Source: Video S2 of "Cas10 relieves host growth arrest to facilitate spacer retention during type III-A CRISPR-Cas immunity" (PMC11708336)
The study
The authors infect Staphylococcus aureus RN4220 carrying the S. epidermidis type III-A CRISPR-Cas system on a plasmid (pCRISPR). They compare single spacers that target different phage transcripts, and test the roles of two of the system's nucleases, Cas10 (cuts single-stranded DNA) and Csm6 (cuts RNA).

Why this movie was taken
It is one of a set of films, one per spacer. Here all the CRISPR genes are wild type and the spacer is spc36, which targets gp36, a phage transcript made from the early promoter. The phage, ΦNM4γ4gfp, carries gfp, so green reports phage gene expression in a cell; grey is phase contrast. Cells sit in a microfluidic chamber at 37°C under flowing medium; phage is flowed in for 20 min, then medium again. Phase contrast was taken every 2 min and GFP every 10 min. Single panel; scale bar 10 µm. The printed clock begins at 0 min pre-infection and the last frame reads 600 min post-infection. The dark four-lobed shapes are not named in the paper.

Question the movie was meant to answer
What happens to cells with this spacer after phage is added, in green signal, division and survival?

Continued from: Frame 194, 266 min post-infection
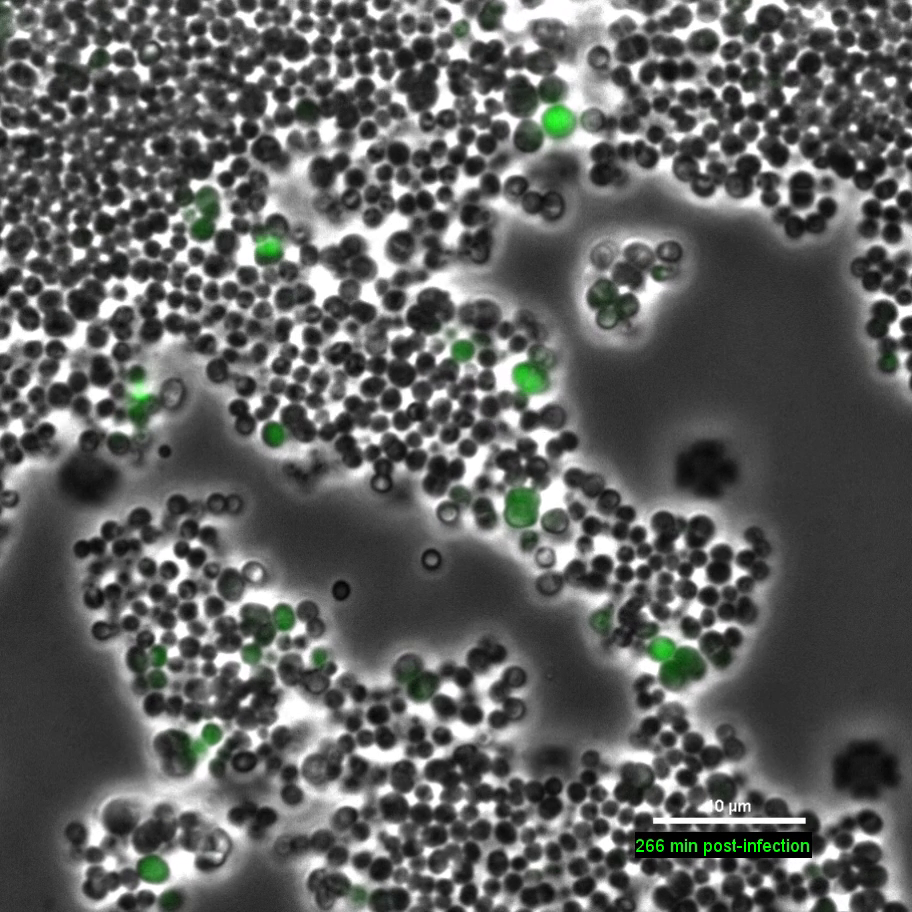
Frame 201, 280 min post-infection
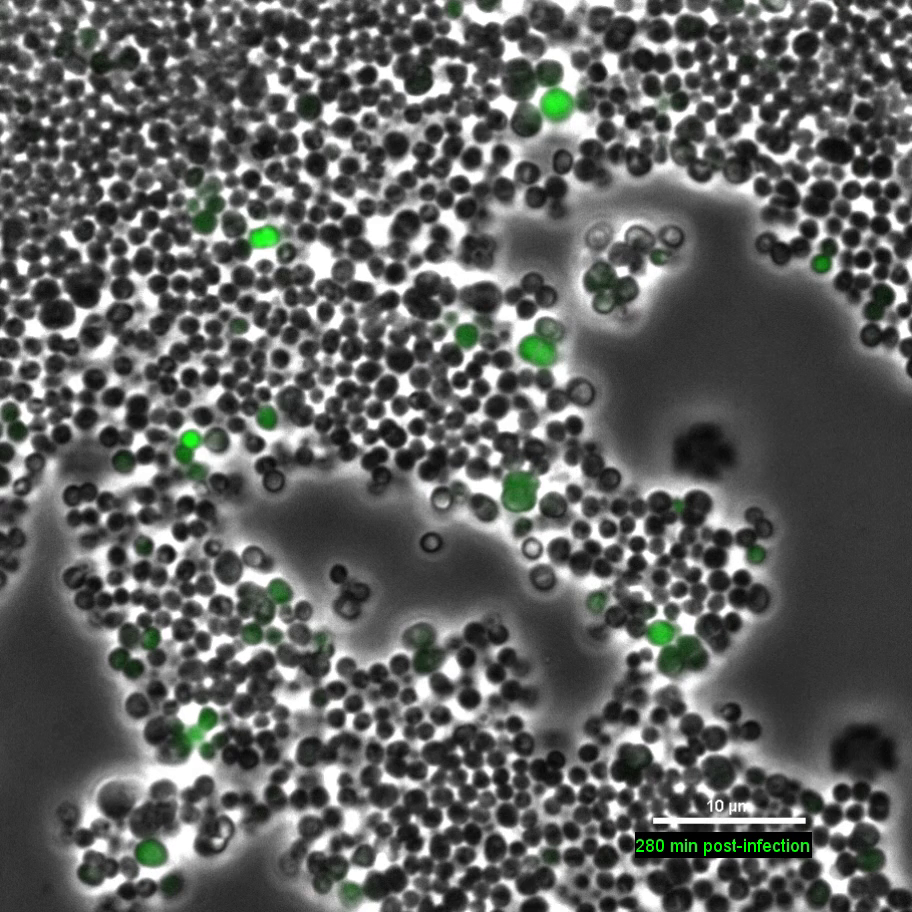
The recovered population keeps growing, and the upper-left and central clusters have now closed most of the pockets between them. Their joint front is meeting the lower-left cluster beside the left-hand support. Division probably drives this, with crowding pushing cells outward and settling cells adding to it: several cells join the lone cell in the channel between 272 and 276 min, too abruptly for division.

The labelled left-hand tip cells persist. Refreshed GFP at 270 and 280 min again marks distinct cells, one small and bright beside dimmer ones, carried along with the advancing front, so their earlier mismatch was not lysis, although retained GFP alone does not prove they are viable. The bright cell at the seam is elongated, about one and a half times longer than wide, but has no clear waist, so it may be growing toward division or lying against another labelled cell.

By 280 min, a few normal-sized GFP-positive cells appear at cluster edges, including the far-right cluster. Late infection is possible, but so is immigration; neighbours stay dim. The large GFP-positive cells persist without clear division, and the small right-hand cluster still does not grow, with several pale cells, so its arrest lasts while neighbours multiply.

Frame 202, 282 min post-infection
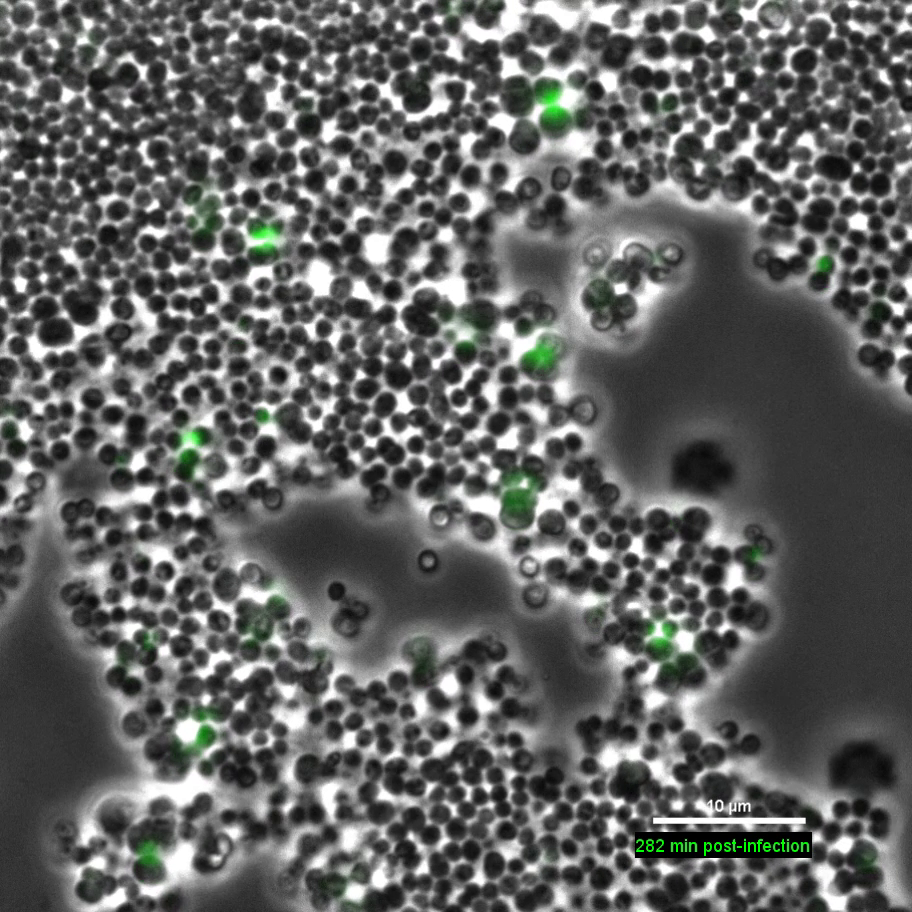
Neither growth nor infection visibly advanced in these two minutes, a small part of the roughly 30–60 min division cycle. The cells and the chamber supports shift together by about one cell diameter, so this is stage drift rather than growth pressure or flow. Allowing for it, neighbours keep their arrangement, and the loose cells in the channel below the central cluster stay beside one another, so they are probably settled there for now.

GFP, apparently held over from 280 min, no longer sits on its cells. The bright cells at the upper middle and at the seam only seem to split where old signal straddles dark cells and bright gaps. This is not division, leakage or spread, and it does not help decide whether the seam cell is dividing. The swollen cell below the central cluster stays undivided, and the small right-hand cluster keeps its roughly ten cells, including its pale ones, so arrest persists without clear lysis.

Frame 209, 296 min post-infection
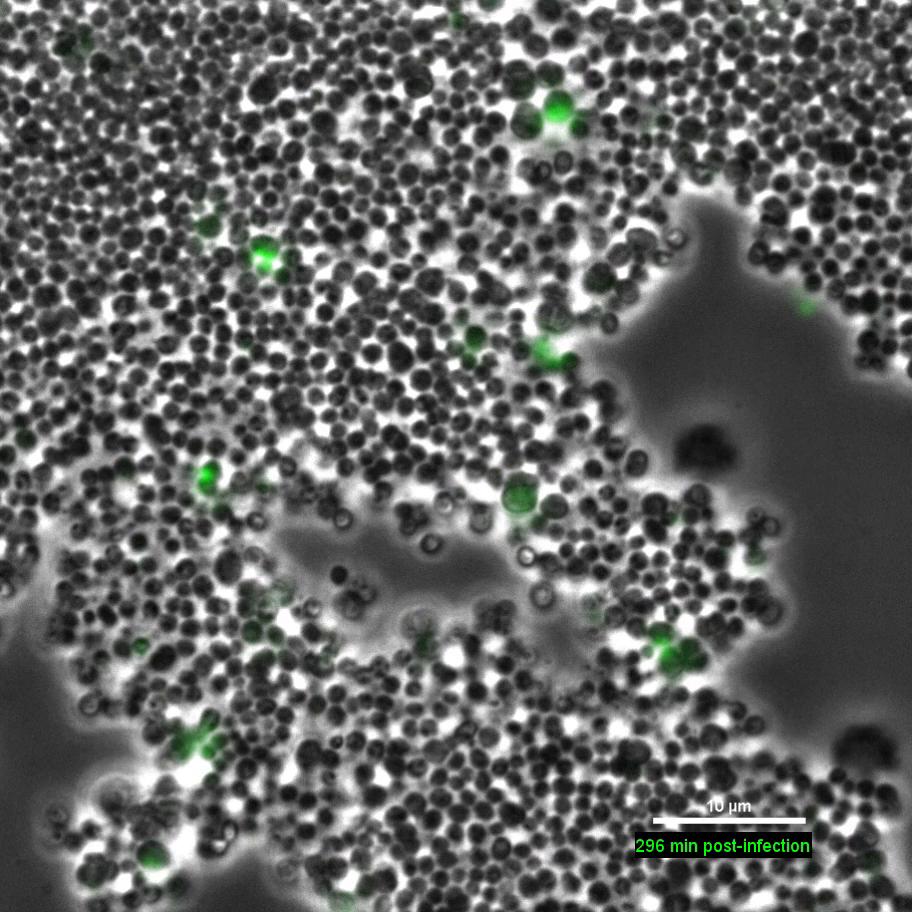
The recovered population keeps filling free space and has now reached and joined the small arrested right-hand cluster, whose outer side still faces open medium. A clump of about four cells appears in its gap with the central cluster by 286 min, and by 292 cells pack that gap, too fast for local division alone. Crowding and cells carried in probably add to growth. At least one pale arrested cell is no longer distinguishable there after 288, but it may be covered, so lysis cannot be inferred. The channel below the central cluster also narrows, while the same loose cells stay in it, supporting settlement.

GFP refreshed at 290 min shows the upper-middle cell and both swollen central-cluster cells still whole and undivided; the seam cell is one elongated body without a clear waist, so division there is not shown. The far-right edge cell has lost roughly 40% of its peak GFP since 280 min, through focus, displacement or falling content. No GFP wave appears. By 296, a brief stage drift misaligns the held-over signal, so apparent dimming is not silencing.

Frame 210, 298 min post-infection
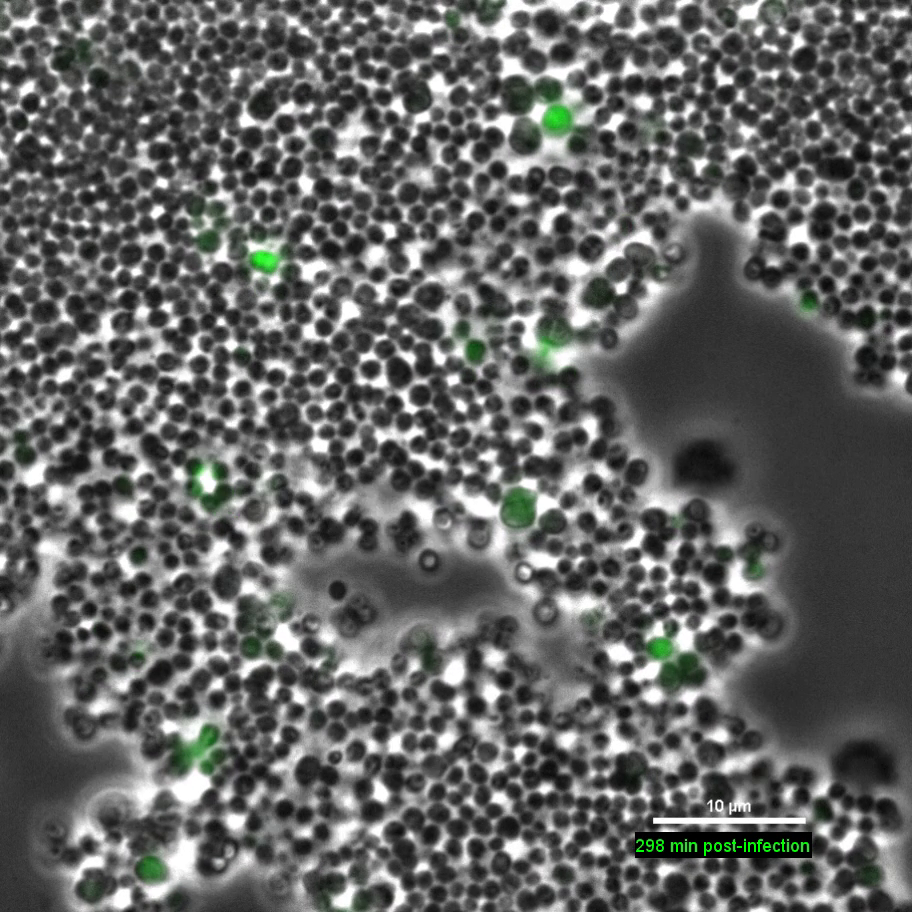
The arrested GFP-positive cells persist among the dividing population, and these two minutes show no clear division, infection or lysis. The stage has drifted back; allowing for that, neighbouring cells keep their arrangement, and the loose cells in the channel stay put. The ring-like pale cells along its margin also stay put, so their appearance alone does not show fresh lysis.

GFP again coincides with most cell bodies, which supports reading the 296 min dimming as misalignment rather than silencing. The swollen cell below the central cluster is filled by GFP, so it still retains cytoplasm without dividing. The seam cell is still one elongated body. To the right of the channel, a bright cell sits beside dimmer labelled ones, showing that phage expression or GFP retention differs even between neighbours.

The signal is held over from 290 min, so two places cannot be judged here. The GFP-positive spot at the far-right edge may no longer belong to the cell beneath it, and at the left-hand tip GFP surrounds a phase-bright spot, which could be a gap or a damaged cell.

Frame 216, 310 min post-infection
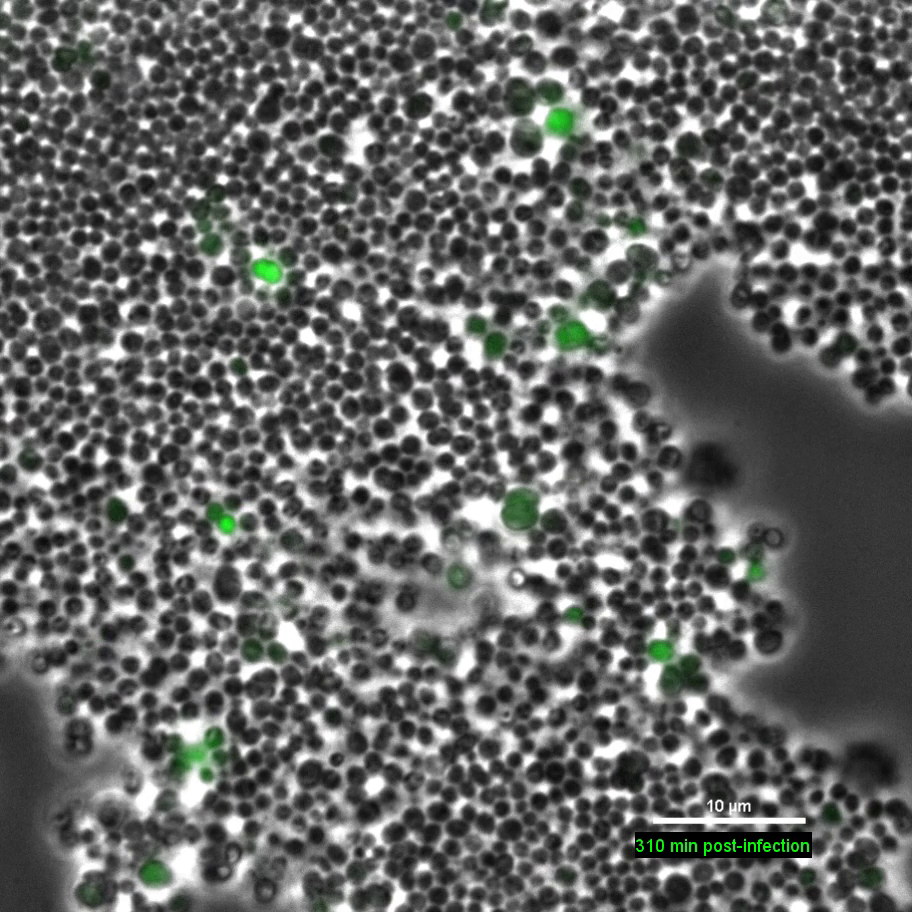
The recovered cells are closing the last gaps in the layer, while the most strongly GFP-positive cells stay arrested. The channel below the central cluster narrows slowly until 304 min and is nearly filled by 310, too fast for division alone. Pressure from growing neighbours, plus cells arriving and shifting, probably adds to growth. The loose cells there rearrange, and the right-hand front also advances. Neither crowding nor 300 minutes after phage addition has stopped this population.

GFP refreshed at 300 and 310 min marks a small bright cell beside a dimmer one at the left-hand tip, so the pale spot at 298 was probably a gap, not damage. The swollen cell below the central cluster stays undivided, and no GFP wave or clear lysis appears. One ring-like cell in the channel carries faint GFP at 310, so paleness need not mean emptied cytoplasm.

The seam cell stays elongated but is not clearly split, so division there remains unproven. At the far-right edge, the labelled cell of 290 min is gone by 300, either moved, out of focus or emptied.

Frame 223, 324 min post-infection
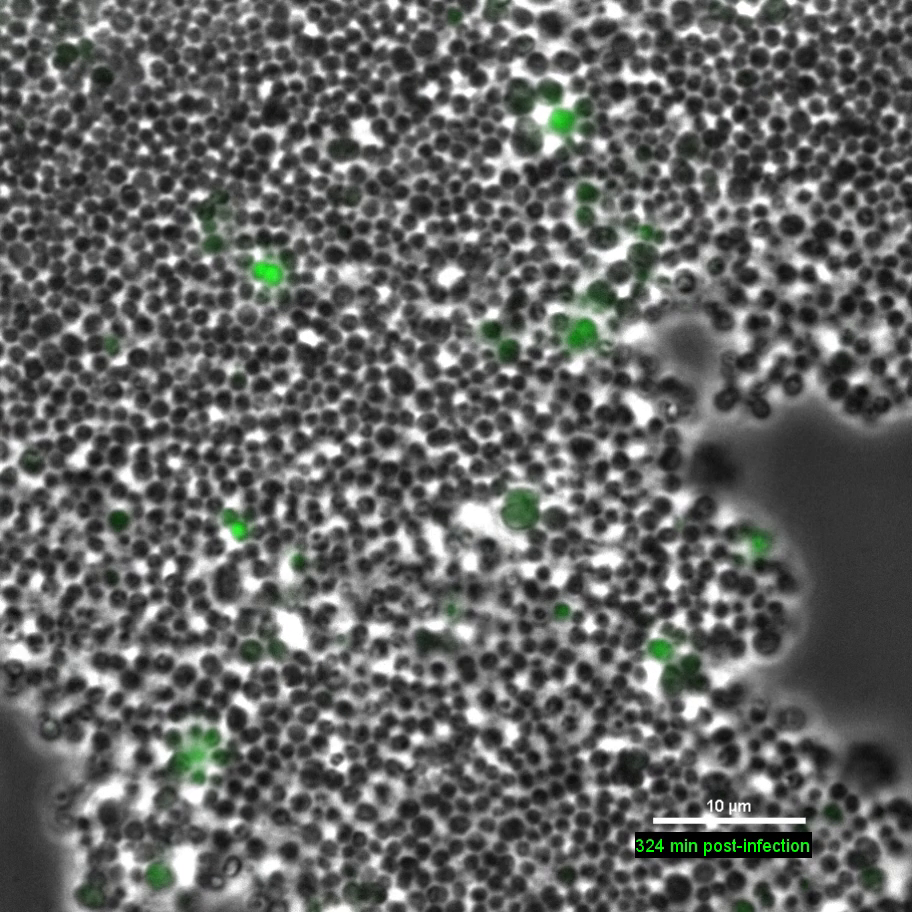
The recovered population keeps advancing, closing the channel below the central cluster and bridging much of the right-hand opening. The channel still holds loose cells at 316 min but is filled by 320, while the upper-right and central fronts join and trap a small pocket between them. This is faster than division alone, so pushing by growing neighbours and settling of carried cells probably contribute.

GFP refreshed at 320 min shows the strongly labelled cells persisting. The swollen cell below the central cluster still has not split; a faint internal line could be a septum it cannot complete. The seam cell now looks more clearly two-lobed, supporting division or two touching cells. Two normal-sized labelled cells become clearer near the upper-right seam, from late infection, movement into focus or rearrangement; their neighbours stay mostly dim, so no GFP wave follows. The faintly labelled ring-like cell in the channel cannot be followed through the infilling, so its loss from view is not evidence of lysis.

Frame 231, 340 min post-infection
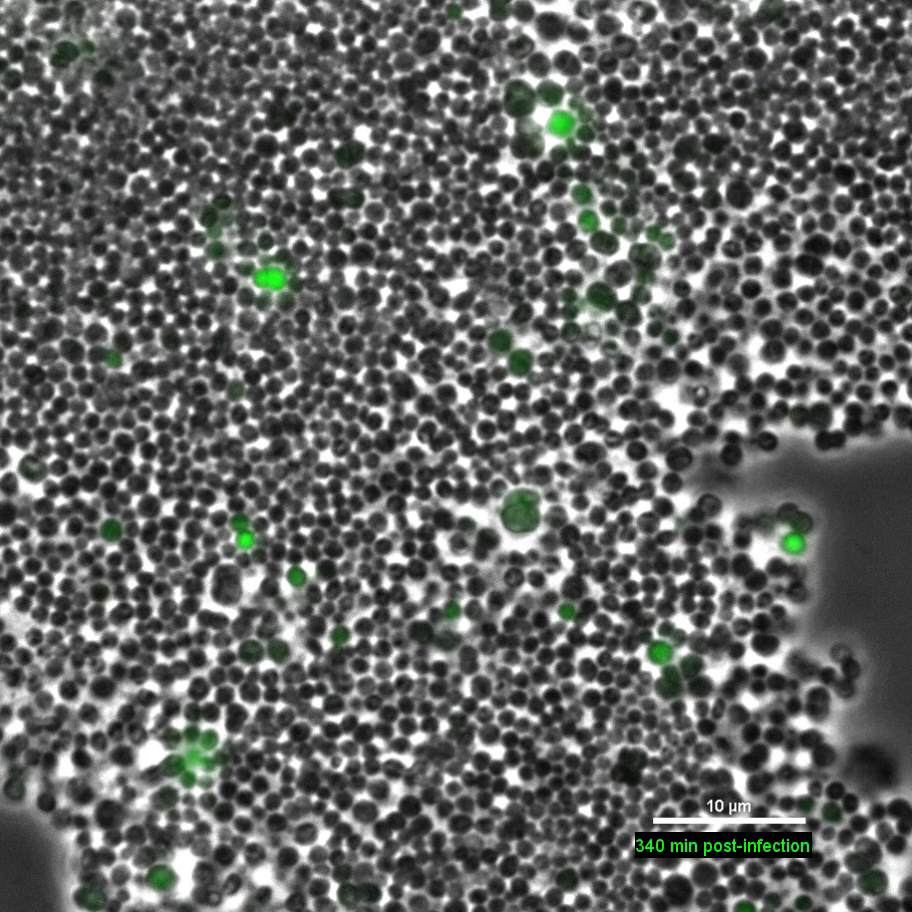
The recovered population is filling its remaining space, while one strongly GFP-positive cell abruptly loses its contents. Cells fill the trapped right-hand pocket by 330 min and occupy the upper part of the lower-left opening between 332 and 338. These bursts are faster than division alone, so growth pressure probably pushes cells in, some perhaps from other layers, and carried cells may join them. Interior gaps also close.

The swollen cell that had stayed arrested beside the central cluster, pushed outward with the front to lie near that pocket, loses its phase darkness between 326 and 328 min. Its GFP, strong at 320, is gone in the 330 min image, leaving a pale outline in the same place. Loss of dense cytoplasm within about two minutes fits rupture of the envelope, after phage damage or prolonged Csm6 activity; dilution by division would be far too slow. No rise of GFP follows among its neighbours by 340, so any phage released is not visibly spreading.

The seam signal is now two touching lobes joined by a shallow waist, consistent with division or with two neighbouring cells. The swollen cell below the central cluster remains undivided. At the right-hand front, a bright cell travels outward with its neighbours; some scattered dim cells become clearer, perhaps through focus or rearrangement.

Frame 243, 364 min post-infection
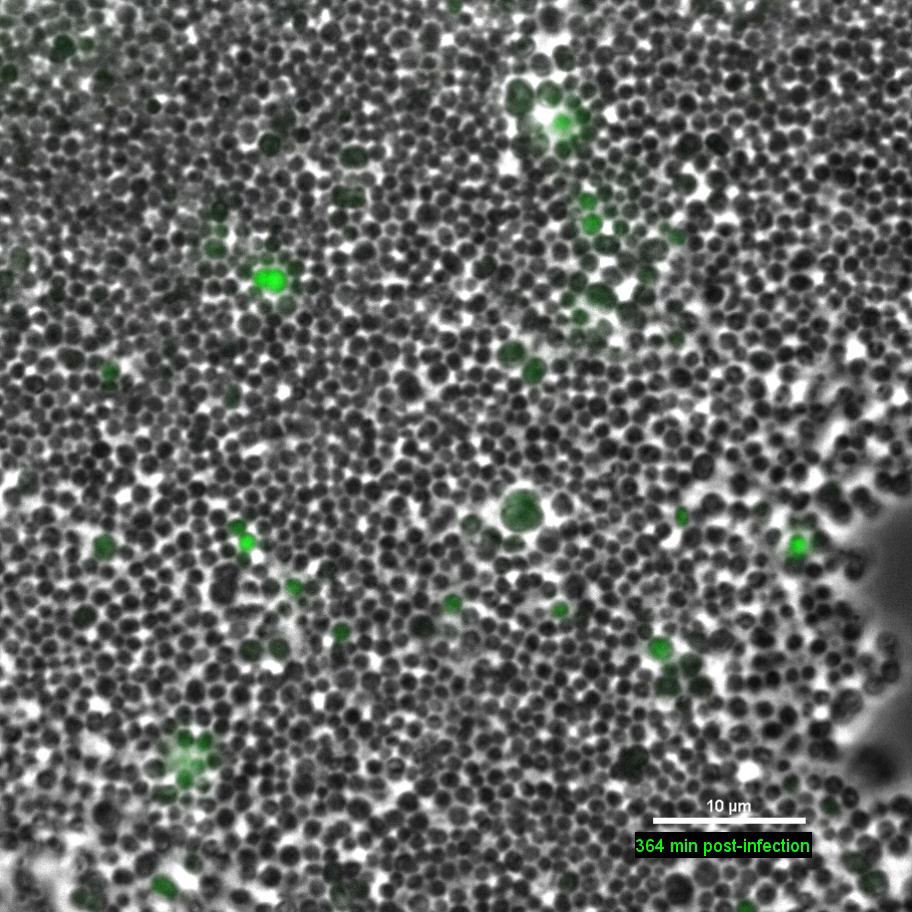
The recovered population has nearly covered the field, still expanding more than 330 minutes after phage arrived. The lower-left opening closes by about 352 min, and the front advances across much of the right-hand opening after 348. Division in the layer probably pushes cells outward; blurred bodies at both margins suggest that some are crowded out of the focal plane. The bright cell that sat on the right-hand front is now enclosed: its neighbours multiplied or slid past it, while it shows no clear division.

The bright upper-middle cell dims and shrinks in the 350 and 360 min GFP images without visibly dividing, leaving a small core in a phase-bright gap. Leakage through a damaged envelope is plausible, but a tilt out of focus could look similar. A small GFP-positive cell becomes distinct by 352 min behind the right-hand front, through late expression or movement into focus; neighbours stay dim, so spread is not evident. The swollen cell remains undivided, and the seam pair stays bright and adds no cells, so any division there did not restore rapid growth.

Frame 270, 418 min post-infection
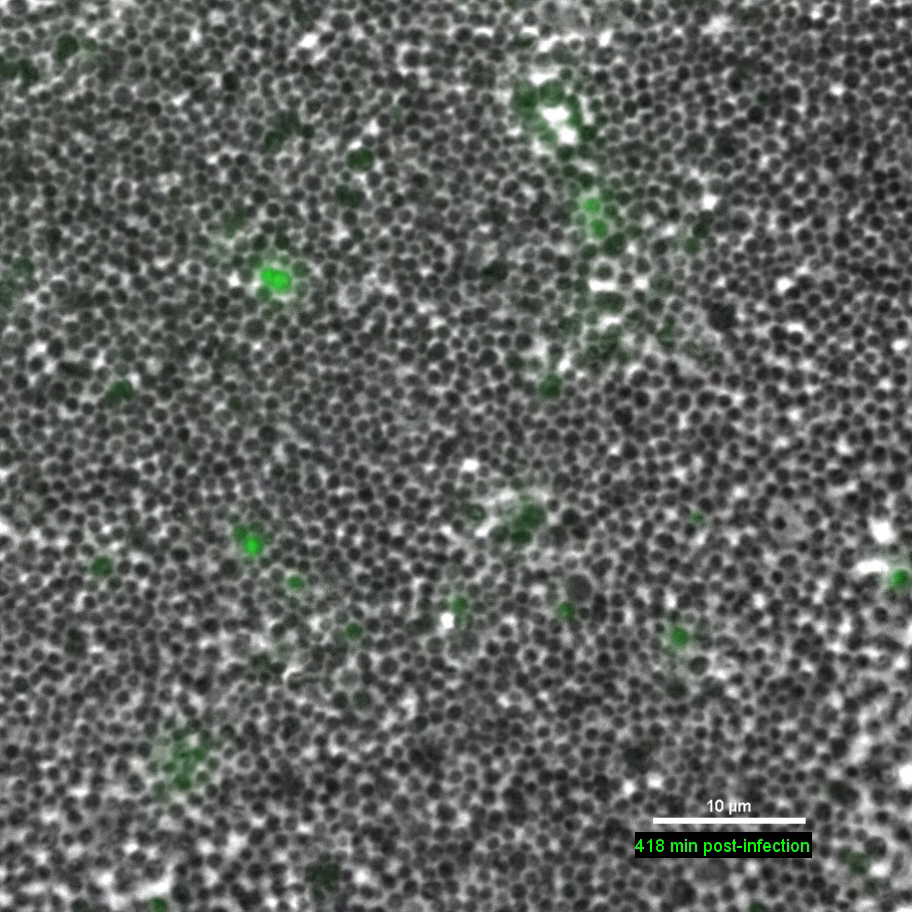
The recovered population has filled the last right-hand opening, while several arrested cells appear to be deteriorating. The opening shrinks through 392 min and is mostly closed by 400–418. Labelled cells inside the layer move outward only about 1 µm, but the bright cell near the front travels nearly 7 µm to the field's edge. Displacement that grows toward free space fits growth pressure from dividing cells. Many cells now look smaller and more tightly packed, perhaps because crowding limits nutrients, although focus may contribute.

The upper-middle cell's GFP core is gone, leaving a phase-bright gap, which strengthens leakage over a simple tilt. The large swollen cell stays round until about 382 min, then becomes irregular, and by 418 GFP marks smaller dark lobes beside a pale area. Collapse after long arrest is plausible, but delayed division or neighbours moving in cannot be excluded. The seam pair stays bright without adding cells, other labelled cells fade, and no new GFP wave appears, so phage is still not visibly spreading.

